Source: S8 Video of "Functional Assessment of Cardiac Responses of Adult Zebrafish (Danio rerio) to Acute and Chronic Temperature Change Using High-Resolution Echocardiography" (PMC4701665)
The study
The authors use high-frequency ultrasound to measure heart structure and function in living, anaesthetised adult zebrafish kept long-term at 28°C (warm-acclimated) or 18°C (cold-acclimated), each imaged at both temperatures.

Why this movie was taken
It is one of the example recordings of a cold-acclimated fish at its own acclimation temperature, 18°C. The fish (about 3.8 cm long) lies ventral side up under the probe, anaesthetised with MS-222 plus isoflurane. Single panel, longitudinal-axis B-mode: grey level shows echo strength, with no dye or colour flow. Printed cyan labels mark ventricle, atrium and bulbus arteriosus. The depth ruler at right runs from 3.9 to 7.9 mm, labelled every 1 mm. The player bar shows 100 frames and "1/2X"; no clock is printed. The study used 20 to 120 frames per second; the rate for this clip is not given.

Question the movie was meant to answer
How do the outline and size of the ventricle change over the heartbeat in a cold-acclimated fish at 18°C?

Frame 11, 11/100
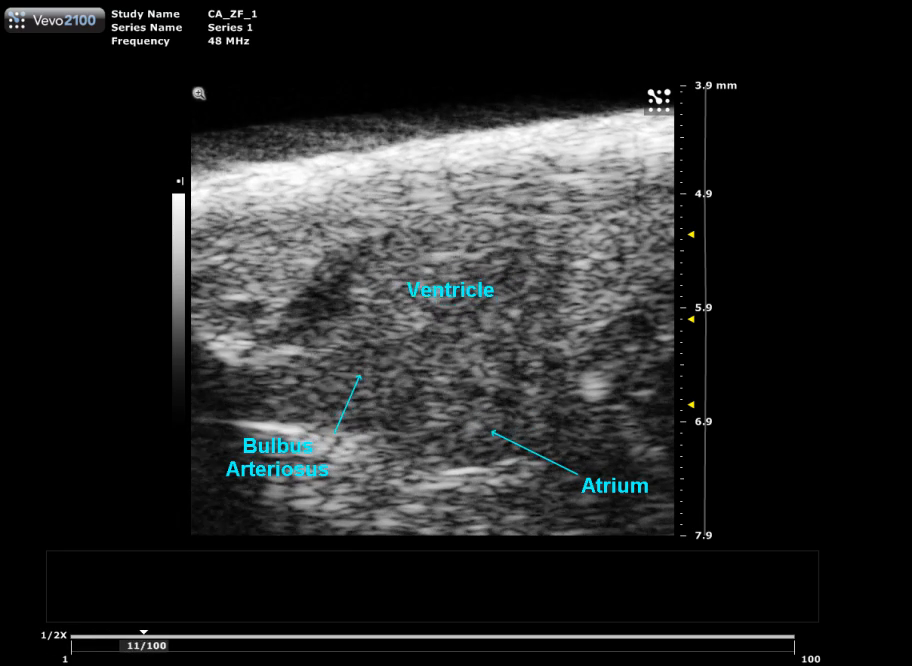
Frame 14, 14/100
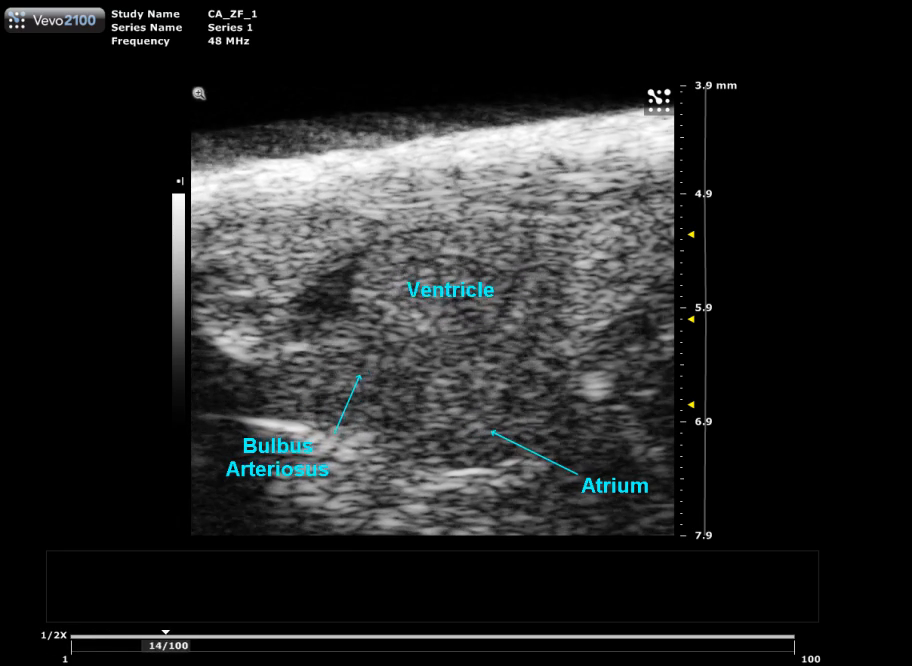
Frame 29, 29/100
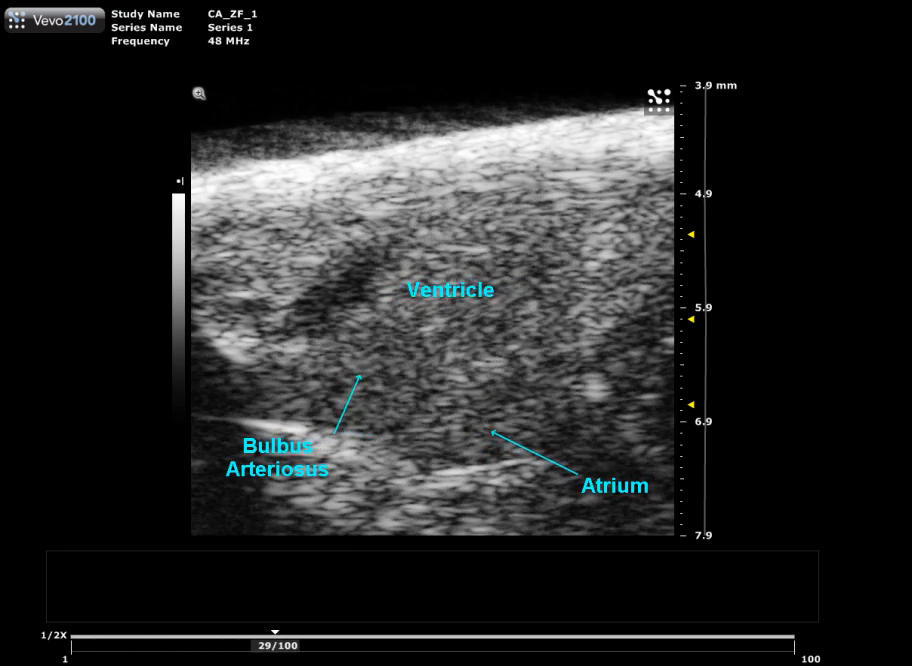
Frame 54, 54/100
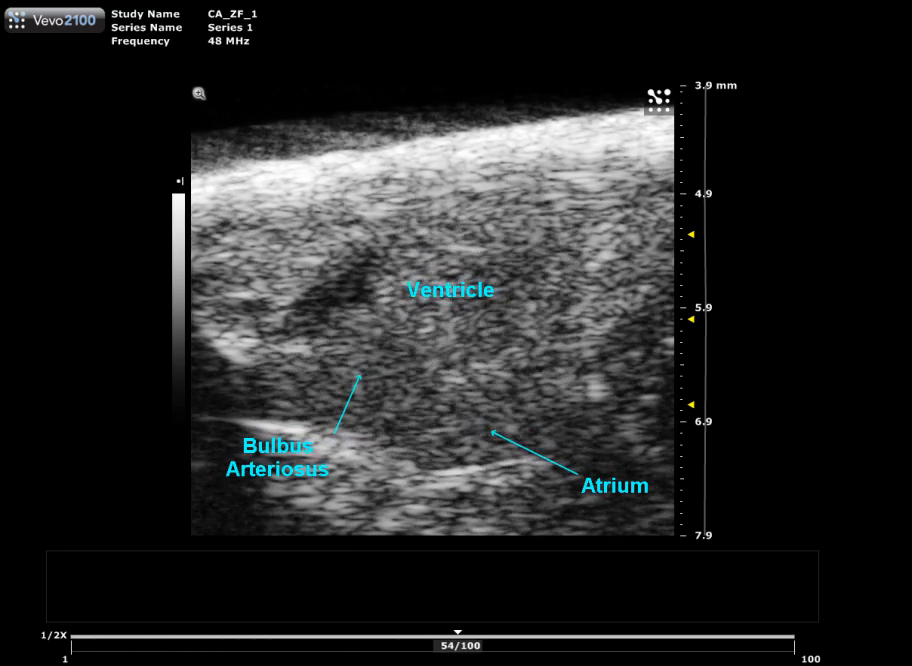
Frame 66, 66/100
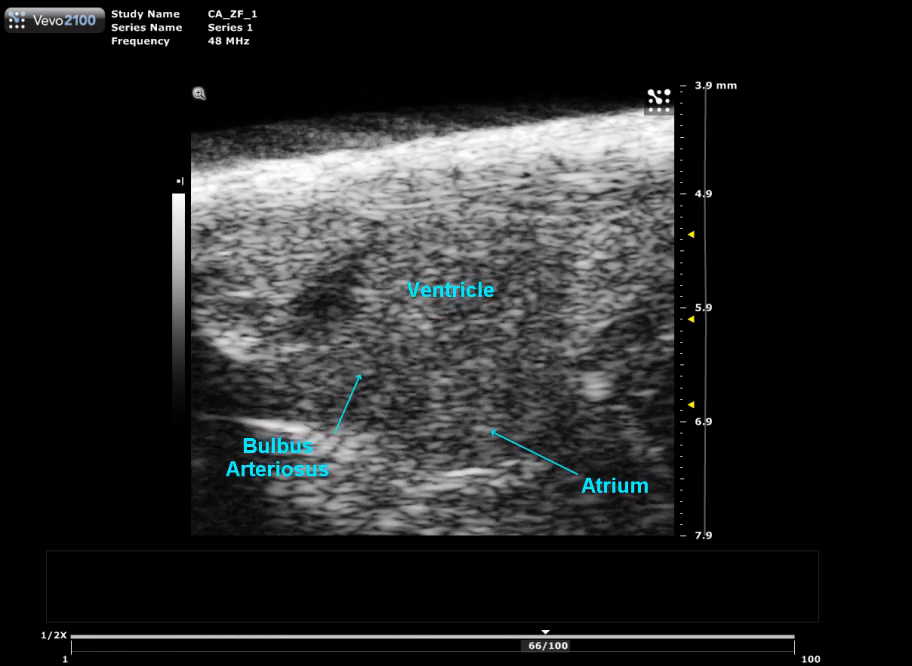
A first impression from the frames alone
Deep ventricular layers keep sliding dorsally while the headward border seems to pause. Seen: in the kymograph, a bright layer stays at nearly constant depth during the pauses (about frames 8-20, 36-45, 62-71 and 85-95), but fainter layers beneath it slope steadily deeper in each beat. The spacing between layers therefore seems to grow when the border barely moves. The notes called this a slack, paused ventricle. Inference: the ventricle may continue slow filling along the ventral-dorsal axis, consistent with weak prolonged inflow in the related colour-flow recording cited in the notes. Rotation or oblique sliding through one scan line could also produce sloping layers.

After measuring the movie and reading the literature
Deep heart wall slides while front border slows
In four of four beats of one cold-kept zebrafish, deep ventricle tissue keeps moving away from the probe while the front border briefly slows and then creeps headward, most likely ordinary slow refilling before the atrium contracts; two of four other fish recordings checked do not show it.

In four of four beats of this one clip, deep ventricular tissue slides away from the probe during the apparent pause. Speckle tracking gives 0.6-1.0 px/frame in depth, against near-zero drift in shallow ventral tissue and body wall. Synthetic warps show the tracker recovers such motion and does not create it. Many parallel vertical lines show the same slopes.

The pause is only partly real. On horizontal lines at y=285 and y=300 the headward border nearly holds still for about five frames early in each window, then creeps headward; whole-window net movement is 7-16 px on these lines. A line at y=306 gives no consistent direction. The bright layer at constant depth is itself sliding headward, which a vertical line cannot show. So the first reader's contrast holds best in the first half of each window, when depth stretch is largest and sideways drift is near zero. In the second half headward sliding dominates.

The spacing claim holds only between static ventral tissue and the moving band. Inside the deep band spacing does not widen, and farther dorsally it narrows in all four windows. A fit over the wider region gives 10-12% area growth and little rotation, but the deep-only fits disagree, so growth in one plane is not proof of filling.

Slow early filling remains the best cause, as an inference. In the colour-flow movie of the same study name and temperature, weak inflow runs for about half the beat up to the atrial kick; scaled by beat fraction it covers these windows. Part of that signal may be atrial. No shared clock or Doppler integral exists for this clip. The paper reports long early inflow at 18°C and plots a low tail, with no wall tracking.

Repeats are mixed: 2 of 4 other B-mode movies. S4, warm-acclimated at 18°C, agrees in one beat; S7 at 28°C agrees weakly. S9, cold-acclimated at 18°C, and S5, warm-acclimated at 18°C, do not, although the tracker sees their fast phases. The motion therefore belongs to individual fish or imaging planes, as far as tested, and says nothing about cold acclimation.

Published zebrafish work already describes the atrioventricular annulus moving dorsally in diastole, with an early tissue wave, and speckle tracking in this view. What is left is a dorsal-then-headward order in one fish, untested elsewhere.

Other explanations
1. Translation or oblique sliding of the deep ventricle without net filling, about 17%. For: sideways drift (1.1-1.7 px/frame) exceeds depth drift in the deep band, and that band does not widen. Against: adjacent tissue barely moves, and depth stretch between ventral and deep tissue is strongest when sideways drift is near zero (zero-based frames 9-14, 4/4).
2. Out-of-plane motion or changing slice, about 7%. For: cannot be excluded in one plane. Against: pause speckle mostly stays trackable and repeats in 4/4 beats.
3. Rotation, about 3%. For: shear term of -0.5 to -0.9 %/frame. Against: 1.5-2.2 degrees per window.
4. Body or breathing motion, about 2%. For: sideways shift in window 62-71. Against: control tissue has near-zero depth drift in all windows.
5. Label, splice or tracker artefact, about 1%. Labelled blocks masked, synthetic controls pass, only the last frame is a duplicate.

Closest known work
Nearest: PMC5278526 (opened, passages). Adult zebrafish echocardiography; the atrioventricular annulus moves ventrally in systole and dorsally in diastole, with early-diastolic and atrial tissue-Doppler waves. Same: dorsal motion of basal tissue in early diastole. Differs: short-axis tissue Doppler, no comparison with the headward border, no 18°C acclimation. Left over: only the in-beat order (dorsal, then headward) in one fish.
PMC4390243 (opened, passages): long-axis speckle tracking of adult zebrafish ventricle, with displacement and strain by segment. Same method and view; differs in aim (cryoinjury).
PMC9635730 (opened, passages): early filling present in cherry salmon and absent in masu salmon; cites trout with biphasic inflow at low heart rate. Same filling question; differs in species and uses flow, not wall motion.
PMC4701665 (source, text read): inflow timing, no wall tracking.

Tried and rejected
My earlier statement that the border never stops: withdrawn, because y=285 and y=300 show a near-plateau early in each window and y=306 has no consistent advance. Dark-pocket area by threshold: too noisy. Uniform stretching of all layers: rejected, sign depends on depth range. Area growth as proof of filling: rejected, since deep-only fits do not show it. Link to cold acclimation or 18°C: not supported, S9 and S5 lack it, S4 (WA) has it. S7 at 28°C: scores 0.32-0.51 by phase, direction only. Doppler integral: not available for this clip; S17 red area is a timing guide only.

